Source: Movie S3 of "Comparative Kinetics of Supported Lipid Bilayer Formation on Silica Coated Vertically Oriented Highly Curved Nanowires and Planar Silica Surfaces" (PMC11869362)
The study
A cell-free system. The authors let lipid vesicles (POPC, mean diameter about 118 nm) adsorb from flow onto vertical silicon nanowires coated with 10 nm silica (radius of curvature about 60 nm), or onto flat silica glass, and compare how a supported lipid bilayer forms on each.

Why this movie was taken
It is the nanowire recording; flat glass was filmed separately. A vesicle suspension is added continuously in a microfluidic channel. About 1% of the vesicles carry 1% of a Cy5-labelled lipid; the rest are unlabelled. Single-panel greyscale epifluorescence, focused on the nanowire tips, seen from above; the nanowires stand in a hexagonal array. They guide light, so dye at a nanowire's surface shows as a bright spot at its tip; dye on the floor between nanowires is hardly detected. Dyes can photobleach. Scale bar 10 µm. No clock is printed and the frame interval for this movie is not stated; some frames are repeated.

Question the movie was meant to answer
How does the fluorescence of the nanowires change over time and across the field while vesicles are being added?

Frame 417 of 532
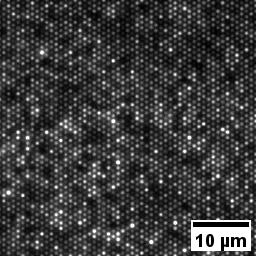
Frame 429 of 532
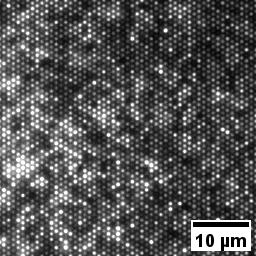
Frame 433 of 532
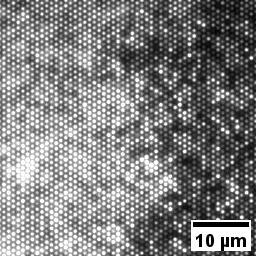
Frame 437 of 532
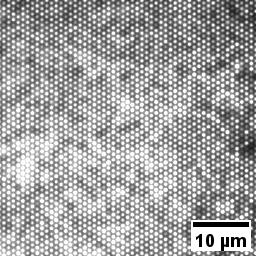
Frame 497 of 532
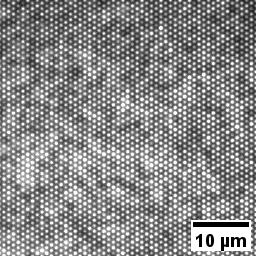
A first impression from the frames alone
A travelling conversion front replaces patchy wire-by-wire signal with a bright, even lattice. For about 400 frames lipid stays patchy and confined to single wires. A ragged boundary then crosses the 43 µm field in about ten frames. At 433 the left is an even bright lattice while the right is still mixed bright and dark; at 437 only small dark patches at the right edge remain; by 440 these are filled, and they stay filled to 531. In other work on flat silica, bilayer edges rupture neighbouring adsorbed vesicles. A similar front here would mean that bilayer growth propagates across an array of tall wires whose curvature matches the vesicles, probably along shafts and floor. The alternative is a coverage or supply front carried by flow. The speed per second is unknown, and repeated frames could distort the speed per frame.

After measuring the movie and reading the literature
Membrane front sweeping across a nanowire forest
After about seven minutes of stuck lipid vesicles building up, a continuous lipid film sweeps across the whole field of nanowires in about ten seconds, which is a main result the authors already report, draw and measure.

Lipid vesicles landing on silica normally sit intact until crowded, then burst and join into a flat bilayer whose edge spreads by taking in its neighbours. The first reader saw such a spread across a forest of nanowires. It is there, and it is a central result of the source paper.

What was not tested comes first: nobody stopped the flow or bleached dye ahead of the front, so the cause of the movement is inferred.

Of 2,304 wires, 2,131 brighten between frames 424 and 442, while 110 are earlier and 58 later. Median onset moves from frame 429 at the left edge to 436 at the right, far beyond shuffled onsets, though half the variance is scatter among wires. All seven horizontal bands move rightward, at 4.8 ± 0.8 µm per frame; a plane fit gives 5.8. A typical wire makes most of its rise in two frames, and the spread between wires falls from 48% to 14% of the mean. Repeated frames, drift and clipping do not explain it.

Methods give one frame per second, and small spikes match Fig 2c after a 16 to 17 s shift. Frame 432 is then the paper's t = 448 s, the panel on which the authors draw this front. They report 4.6 ± 0.8 µm/s, against 1.4 ± 0.3 on flat silica. In the flat-silica movie I find 1.3 µm/s.

Two checks bear on the meaning. In Movie S7, imaged while only unlabelled vesicles flowed, flicker starts in a front that crosses in four of four bands, right to left, at about 5.1 to 6.3 µm/s; arriving label cannot do that. In Movie S1, FRAP of this same bilayer, the bleached disc fills from its rim to nearly the level outside, so lipid passes between wires behind the front. Relative flicker after the front fell rather than rose, and I do not use it. A coverage gradient along the flow remains possible, since the flow direction in the image is not given.

One detail remains. In the left third, wires near final brightness rise from 1% to 17% in the 15 s before the front, and they cluster more than chance. But only 31 of 44 early wires stay bright until the front, no better than ordinary brightening events earlier on. Bilayer islands are possible, not shown, and the authors already propose early patches.

Verdict: observation confirmed, bilayer-front interpretation supported, already in the source paper with number, figure and explanation.

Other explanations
1. Supply or coverage front carried by flow, about 5%. Against: vesicles had been arriving across the field for about 400 s. Stated flow (8 µl/min, 2.5 x 0.1 mm) gives a mean of about 530 µm/s and roughly 70 µm/s a couple of µm from a bare wall (my calculation; flow inside the forest will be slower). S7 has a front without labelled supply. Still open: a coverage gradient along the flow could time local bilayer formation. Figure 1 gives the flow along the channel but not relative to the camera image, so the opposite directions in S3 and S7 do not decide it.
2. Light, focus or a passing aggregate, under 1%. Against: the rise is lasting and evens out wires; real flashes such as frame 333 (+92 grey levels) vanish at once.
3. Repeated frames, splice or display scaling, under 1%.
4. Wires converting independently, under 1% for the main event (shuffle test), though 110 of 2,304 wires have an onset before frame 424.

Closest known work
PMC11869362 (source paper, opened): same movie, same front, same interpretation, speed agreeing with my band estimate. Nothing essential is left as new; only a wire-by-wire count of early switching.
PMC8280725 (opened only at a passage found by the words front, autocatalytic and patch): POPC bilayer formation on glass, mesoporous silica and polymer/silica films with tracer vesicles. Same general process; no vertical wire array.
PMC2680641 (abstract only): rupture of POPC liposomes on SiO2; no front across an array.
The earlier planar-front papers cited by the source (refs 10, 11) were not opened; its text says its planar rate is consistent with them.

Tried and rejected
Repeated frames distorting speed: none near the front.
Unknown frame rate: recovered. Caveat: the frame-333 flash has no counterpart in Fig 2c at the expected time, presumably removed by background correction.
S7 front by peak of frame-to-frame change: no order; half-rise of fluctuation gave a front, repeated in 4 of 4 bands, r = -0.76 to -0.97.
Relative fluctuation as a sign of mobility: fell rather than rose, so not used.
Early persistent wires as islands, stated more strongly in my first draft: the control at earlier times showed equal persistence, so narrowed.
S4 scale bar guessed as 47 px in my first draft: measured as 55-56 px, so 7.2 px/s is 1.3 µm/s, not 1.5.
Long-range raggedness of the front: residual onset correlation 0.24 between neighbours, 0.04 at 20-25 px; local only.

